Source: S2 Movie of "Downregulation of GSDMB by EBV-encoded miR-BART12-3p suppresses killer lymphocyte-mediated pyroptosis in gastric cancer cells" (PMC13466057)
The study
The authors co-culture human gastric cancer cell lines, with or without Epstein-Barr virus (EBV), with killer lymphocytes and ask whether the virus affects whether and how the cancer cells are killed.

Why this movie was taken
It is part of the first comparison of EBV-negative and EBV-positive cells; this one shows AGS-EBV, a human gastric adenocarcinoma line (AGS) infected with recombinant EBV strain M81, and a separate movie shows uninfected AGS. The gastric cells were loaded with calcein AM (green, a dye that becomes fluorescent in living cells and is held in by an intact membrane) before NK cells were added, at 4 NK cells per cancer cell. The caption says only NK cells; the figure legend and methods indicate the human line NK-92MI. Single panel, green overlaid on transmitted light; labels and arrows mark an AGS-EBV cell and an NK cell. One image every 5 min; printed clock from about 0 to 8 h. Scale bar 25 µm.

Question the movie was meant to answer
What happens to AGS-EBV cells in co-culture with NK cells, when, and if any die, what do they look like?

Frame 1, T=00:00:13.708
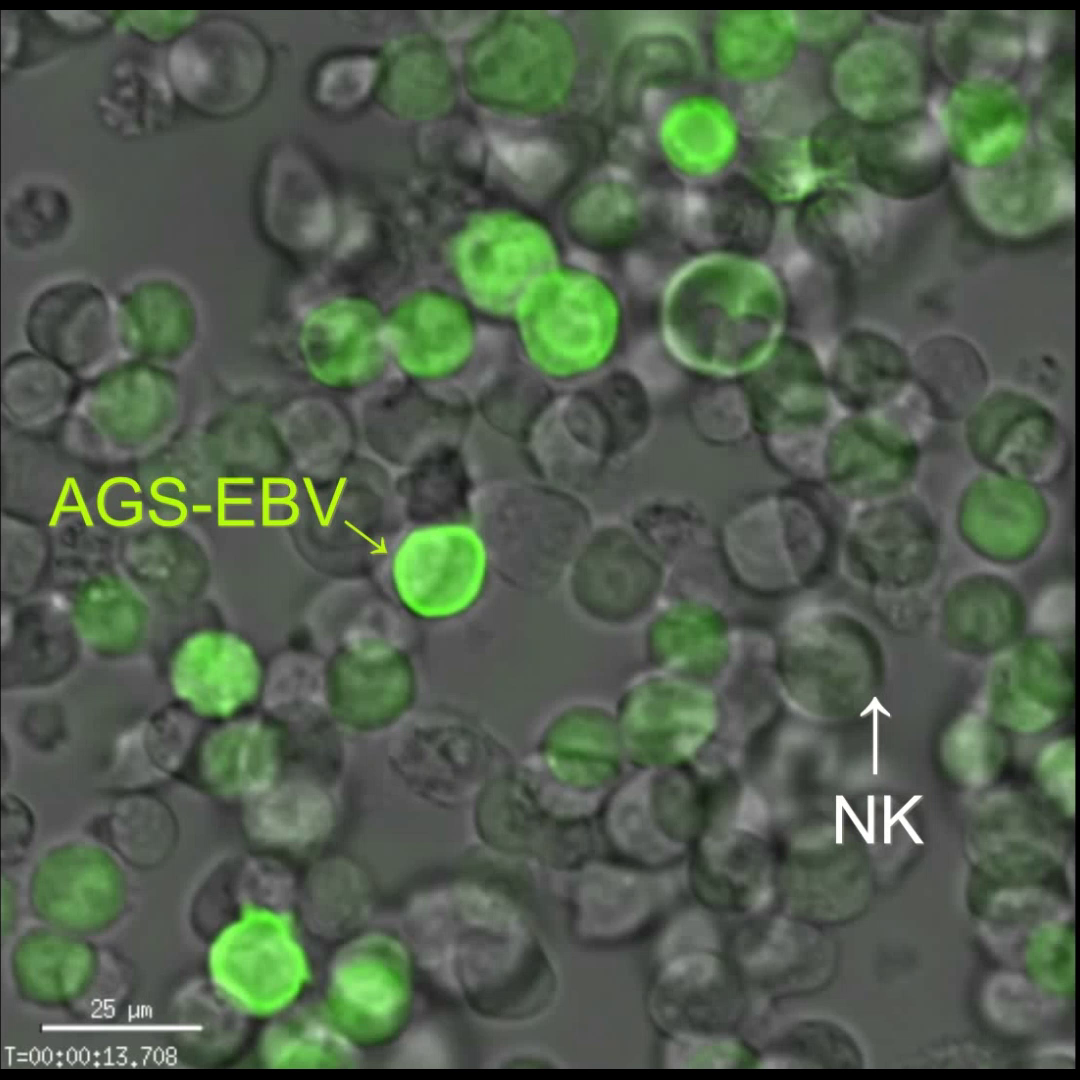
The system pits NK cells against gastric cancer cells carrying EBV. An NK cell weighs activating against inhibitory ligands on each cell it touches. If activation wins, it forms a synapse and releases perforin and granzymes, or engages death receptors. NK-92 lines are known to lack most inhibitory KIRs, and the MI variant makes its own IL-2, so these killers need little prompting. The open question is whether infected targets die, and how. Esterases in living AGS-EBV cells trap calcein, so sudden loss would report a breached membrane, whereas a cell shrinking or blebbing with its dye retained would suggest apoptosis, at least early on.

At the start, many AGS-EBV cells hold calcein and so have intact membranes. The marked cell is bright, smooth and about 14 µm across. Most targets are round rather than spread, probably because they were recently detached for loading. Unlabelled cells, presumably mostly NK cells, already touch many of them, but contact alone does not show a synapse. Dimmer cells are ambiguous: poorly loaded or leaky targets, or NK cells that took up dye. The culture also has a baseline of damage or stress: dark granular cells, one spiky bright cell, and one large cell with calcein confined mainly to its rim around hollow-looking contents. None of these can yet be credited to NK attack.

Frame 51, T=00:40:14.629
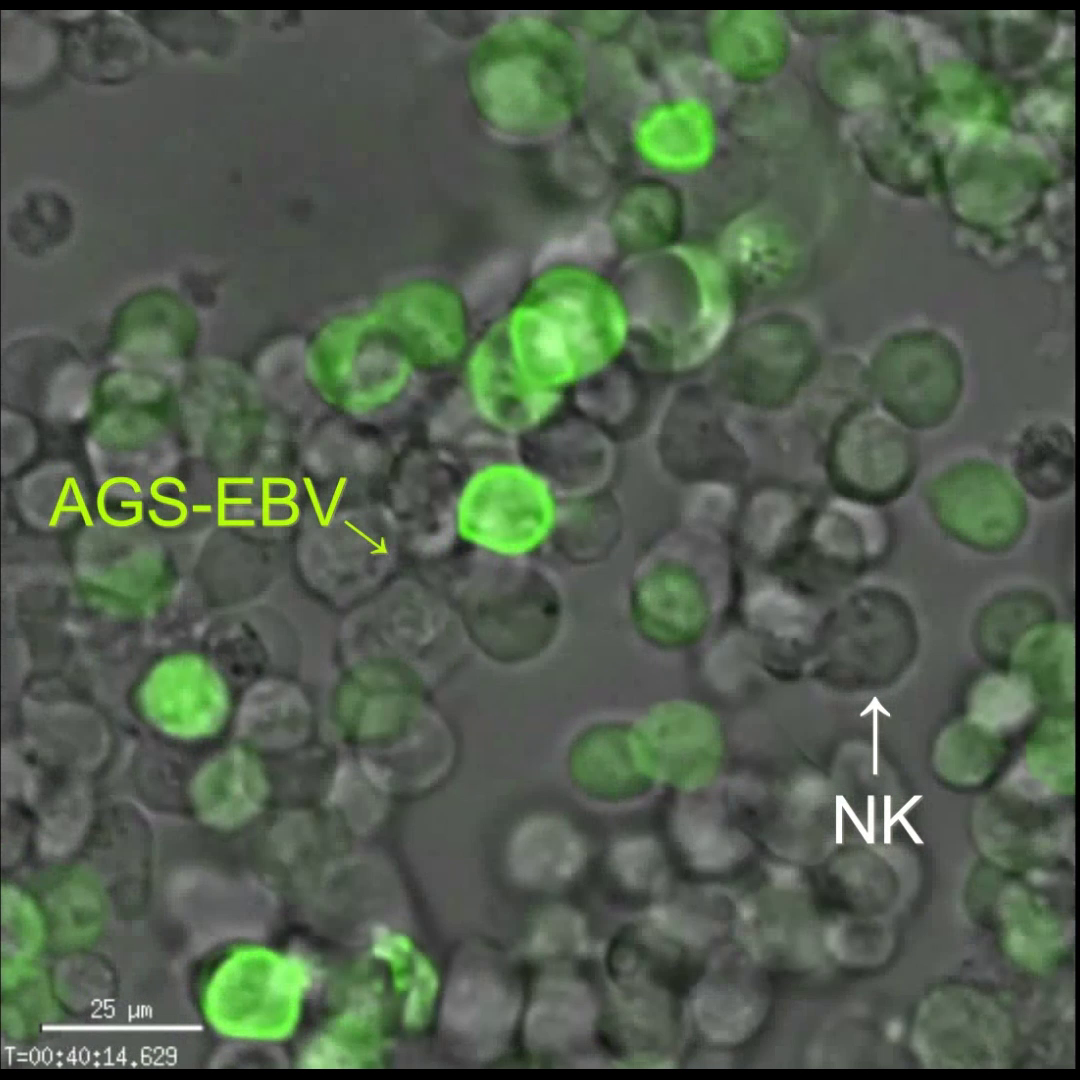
At least one infected cell dies in an apoptosis-like way, while most labelled targets keep intact membranes. A calcein-bright cell beside the formerly spiky one is round at 10 min, but by 20 min it has broken into a cluster of blebs, and ragged pieces still hold dye at 40 min. Caspase-driven actomyosin contraction, set off by granzymes or death receptors, would explain fragmentation before full leakage. Such speed fits NK killing, but no delivering synapse is resolved, and damage already under way remains possible.

Another cell, beside the hollow-looking one, seems to fail differently. It is ragged from the start and a ball of calcein specks by 20 min; by 40 min a faint, thin-walled bubble about 27 µm wide lies against it. A membrane ballooning around diluted dye would suggest lytic death, such as pyroptosis, though the bubble's owner is uncertain.

The marked cell survives: it extends a calcein-filled protrusion, elongates, then rounds up about 14 µm away with its dye retained. The spiky cell also smooths and stays bright, so its spikes were not a sign of imminent death. In the hollow-looking cell, calcein now sits mostly in a crescent on one side, suggesting a large vacuole displacing the cytoplasm rather than membrane rupture.

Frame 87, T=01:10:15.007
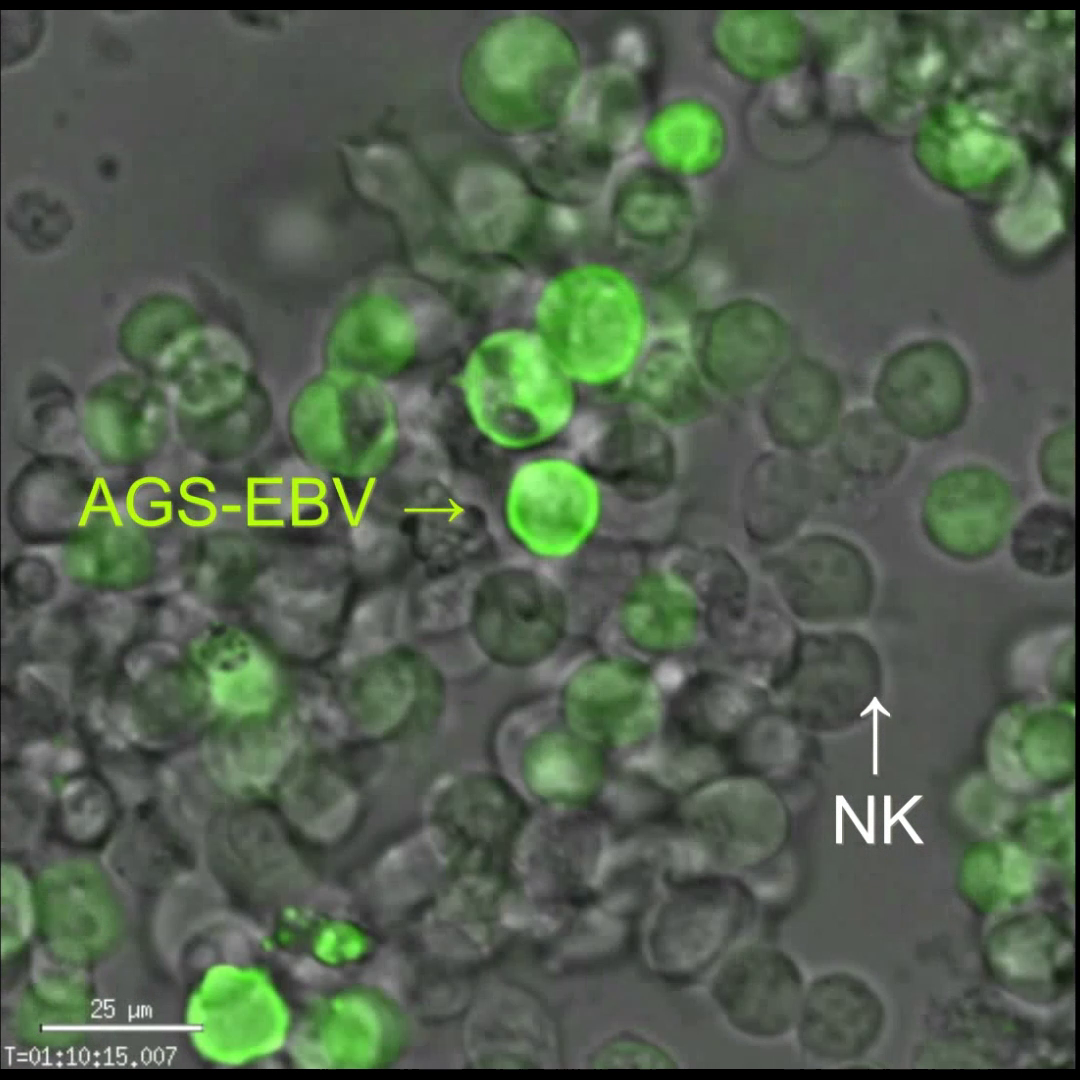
Killing remains patchy. The marked AGS-EBV cell still holds calcein and stays rounded after 30 more minutes among unlabelled cells, so contact has not led to membrane failure. The fragmented cell's remains gather into compact beads that retain dye, as expected of sealed apoptotic bodies.

Leakage is likelier elsewhere. The thin-walled bubble beside the speckled cell loses its outline by 50 min, leaving a faint calcein haze that sinks almost to background by 70 min, as it would if the membrane burst; a shift out of focus could add to this. The neighbouring hollow-looking cell weakens my vacuole-only reading: its bright crescent fades from about 50 min and is nearly lost by 70, suggesting dye leakage, although leaving the focal plane would look similar.

Another bright target further down becomes irregular at 45 min and then partly dimmer, with a dark granular body over it. That could be early injury or just overlap and focus.

Two other targets keep bright cytoplasm around persistent dye-free compartments. These may be vacuoles or overlying cells, but an engulfed NK cell (cell-in-cell, known for other tumour lines) is possible. Beside the marked cell, an unlabelled cell turns granular by 60 min; whether it is a dying NK cell or a leaked target is unclear.

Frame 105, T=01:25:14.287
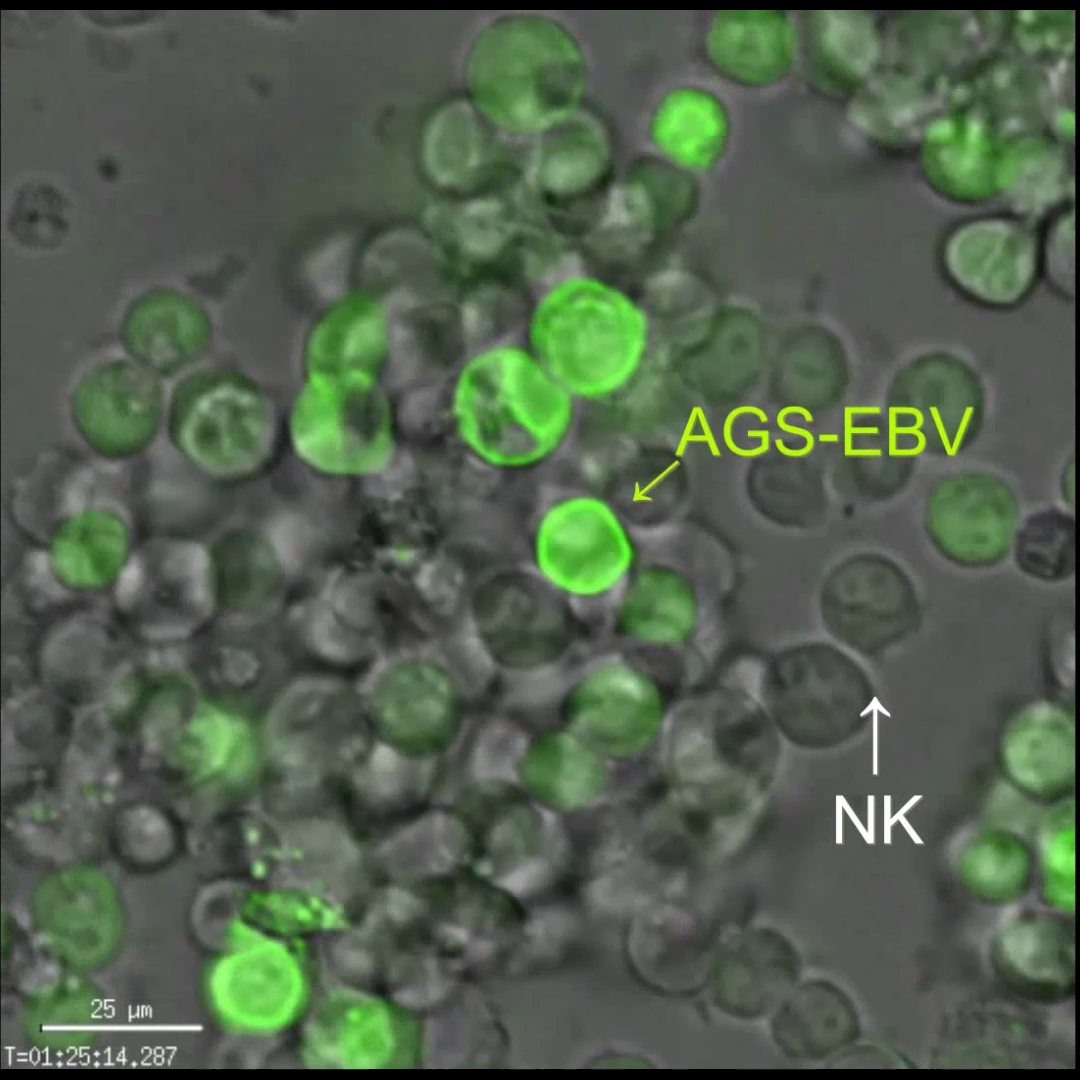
The infected targets still mostly resist lysis: the marked AGS-EBV cell stays round and calcein-bright while shifting about 7 µm, with brief flattening of its outline. Neighbouring cells probably jostle it, and its membrane shows no sign of perforin-scale leakage.

The earlier dead cell continues to break up. Its compact beads spread by 85 min into a ragged, stretched cluster, with small dye-holding pieces further away. Crawling neighbours may be pulling the sealed fragments apart, but phagocytosis is not shown.

The possible early injury I noted now looks like overlap: the dark granular body separates from the bright target by 80 min, and the target keeps dye, though blurred. Just above the marked cell, one bright target's dye-free space widens into compartments divided by calcein-filled strands. That suits growing or rearranging vacuoles, yet an internalised cell remains possible. The granular unlabelled cell nearby becomes darker and more ragged, with a tiny calcein speck, probably degenerating; its identity remains unclear.

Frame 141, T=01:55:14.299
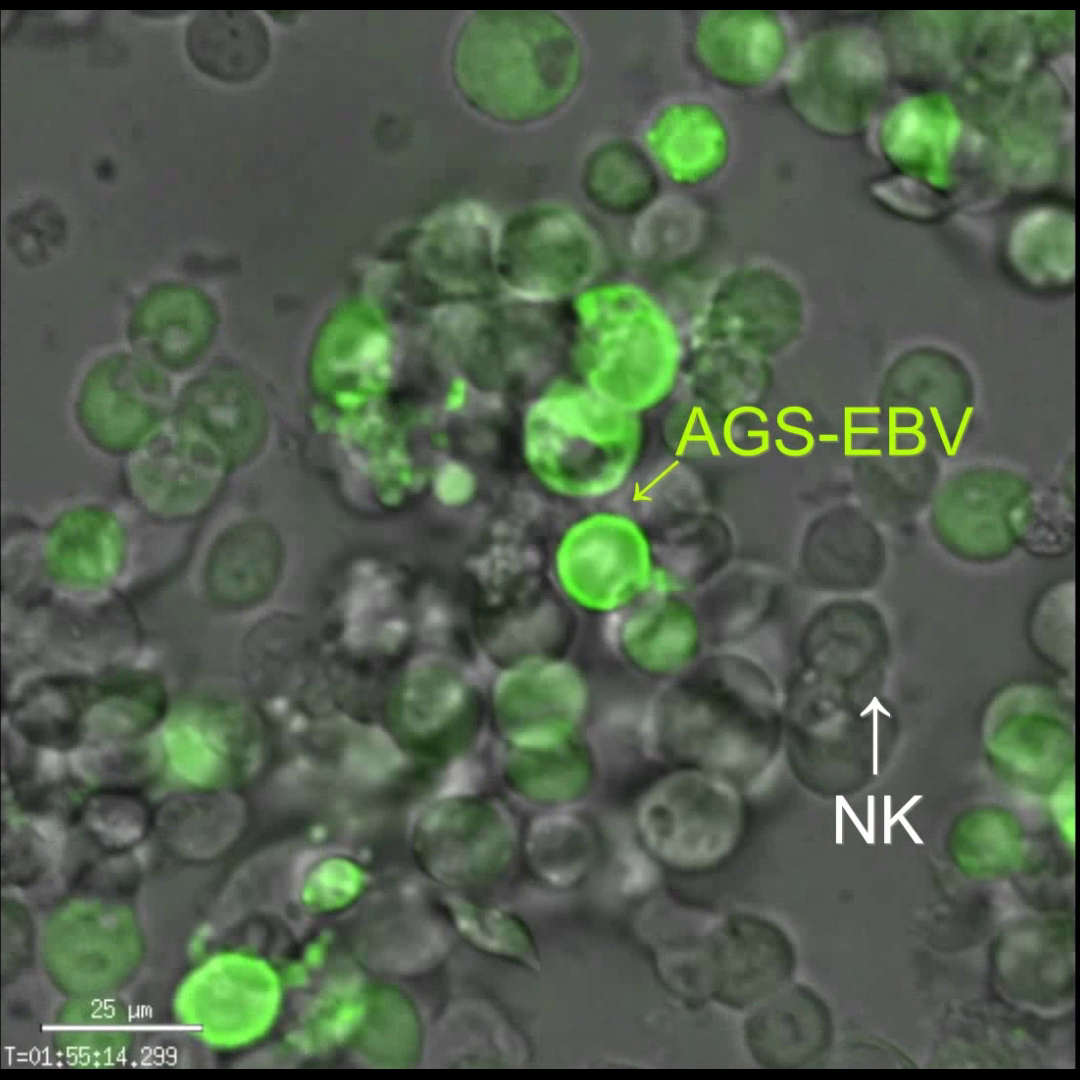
A second infected target now dies in an apoptosis-like way. The lower cell of a touching bright pair, which held a dye-free compartment, is still rounded at 90 min. Its edge roughens by 95, it is blebbing by 100, and by 110 to 115 it lies in ragged, dye-holding pieces, with a smooth, dimmer body nearby that may be a large bleb. Collapse within about 15 min, with calcein kept in the fragments, fits caspase-driven contraction and sealed membranes better than immediate lysis. NK cells are the likely trigger, though no synapse is resolved. Its attached partner keeps its dye, so death is not spreading simply by contact.

The formerly spiky target comes under close attack or strong pulling. It pushes out a calcein-filled knob by 90 min, and at 105 to 110 an unlabelled round cell sits directly against its flank while calcein threads and a separate bead about 5 µm wide appear there. Its body is smooth again at 115. This contact is the best killer-cell candidate so far, but shedding from mechanical tugging would look the same.

The marked cell survives. It pushes out a calcein-filled projection by 100 min, then rounds up, leaving bright material beside it: a retracting protrusion, a shed piece, or membrane nibbled off by a neighbour (trogocytosis). The multi-compartment target above it also stays bright, while its neighbour turns concave on one side, perhaps from early stress or pressure.

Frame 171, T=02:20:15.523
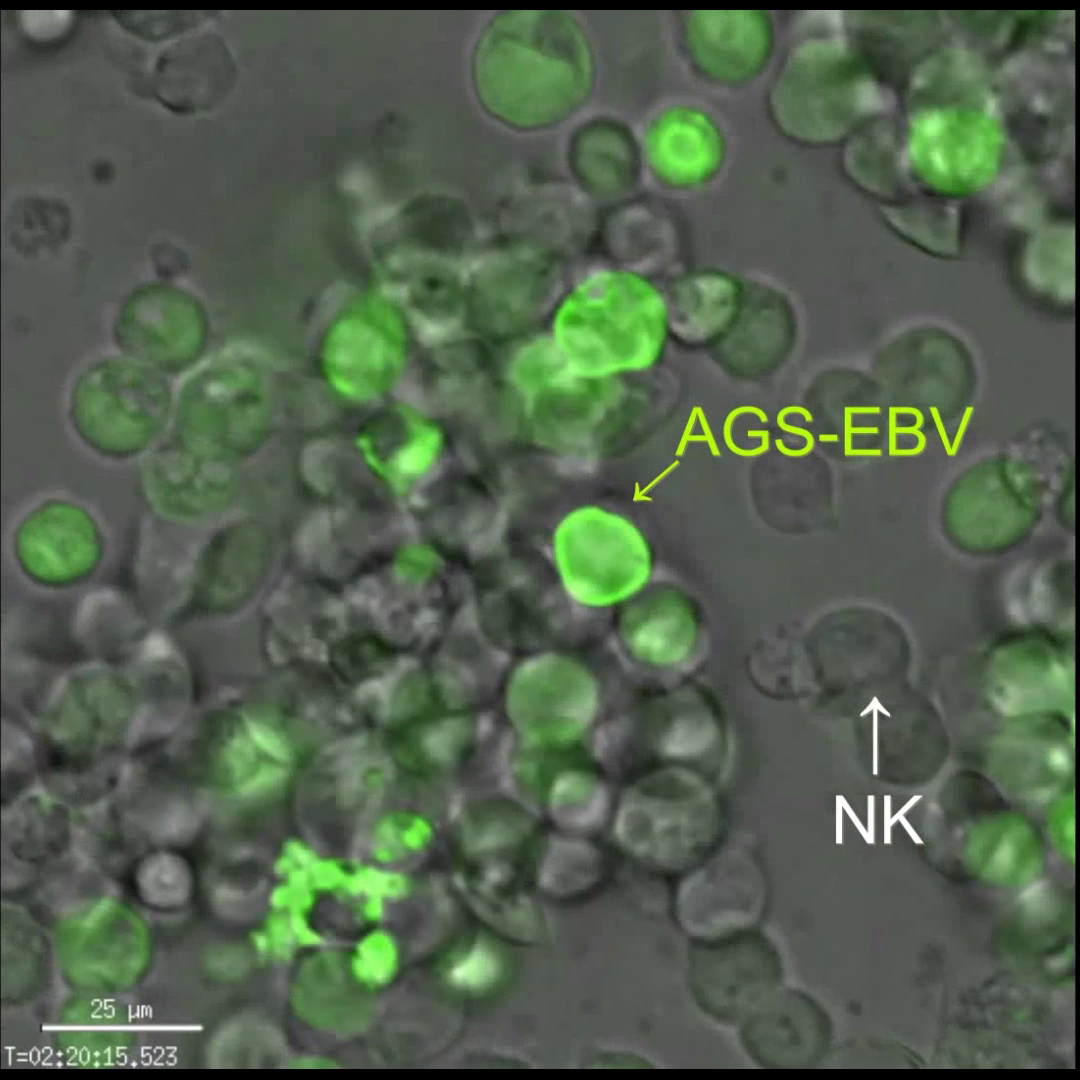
A third infected target dies in the same way. The formerly spiky cell beside the first cell's remains is still smooth at 1:55, with a few calcein beads alongside it; it is blebbing by 2:00, misshapen by 2:05 and a loose network of dye-filled beads by 2:20. Caspase-driven contraction weakening the cortex, then sealing off pieces, fits this sequence better than perforin lysis alone, which should empty the dye. An unlabelled cell lay against it 10 to 15 minutes before the blebbing, so a killing contact is plausible, but no synapse or granule delivery is resolved. Its first spikes long preceded this death, so a link with them is uncertain.

The second dead cell's fragments rearrange into a bright crescent around a dye-free gap, perhaps pressed against an unlabelled cell. Between the two sites, a large pale cell carries calcein specks and a bright body; engulfed debris is possible, but so is overlap.

The marked cell keeps its dye, with the adjoining material gone. The concave target above it rounds up again, so pressure explains that indentation better than injury. Its multi-compartment partner blurs and looks dimmer, probably from shifting out of focus.

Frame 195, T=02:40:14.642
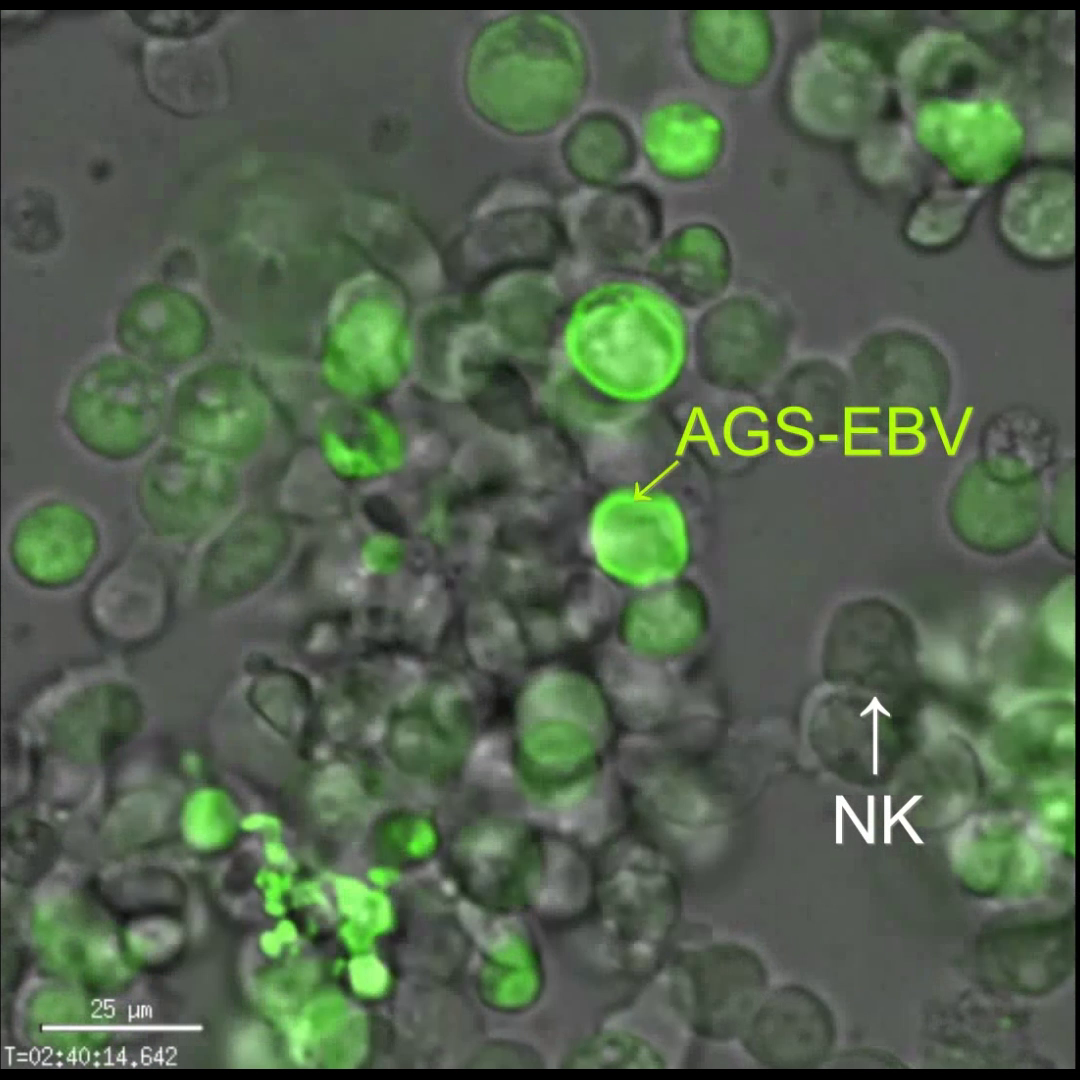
No further labelled target clearly breaks up in this interval, so killing stays staggered. The marked AGS-EBV cell shifts about 6 µm and turns slightly angular but keeps its calcein. The formerly concave target above it now shows a bright rim around a rounded interior, about 18 µm across. A large vacuole, an internalised cell, mild swelling or a new focal plane could all explain this. Its multi-compartment partner fades beneath it, so leakage is possible, though overlap could hide its dye.

At the cluster's outer edge, a faint, thin-edged dome of calcein appears at 2:35 and is more than 30 µm wide by 2:40. A ballooned, leaking membrane would look like this, but so might cells lying far above the focal plane.

The dead cells' fragments still hold dye. The beads bunch together by 2:30, then spread into a chain by 2:40, probably dragged by neighbours. The second victim's remains curl into lumps around dark gaps, and another bright piece stays within a round, dim outline. Both suit uptake by a neighbour, but fragments wrapped around a cell would look the same.

In the far group beyond the marked cell, one bright target loses its round outline by 2:40, perhaps from early contraction or from pressure.

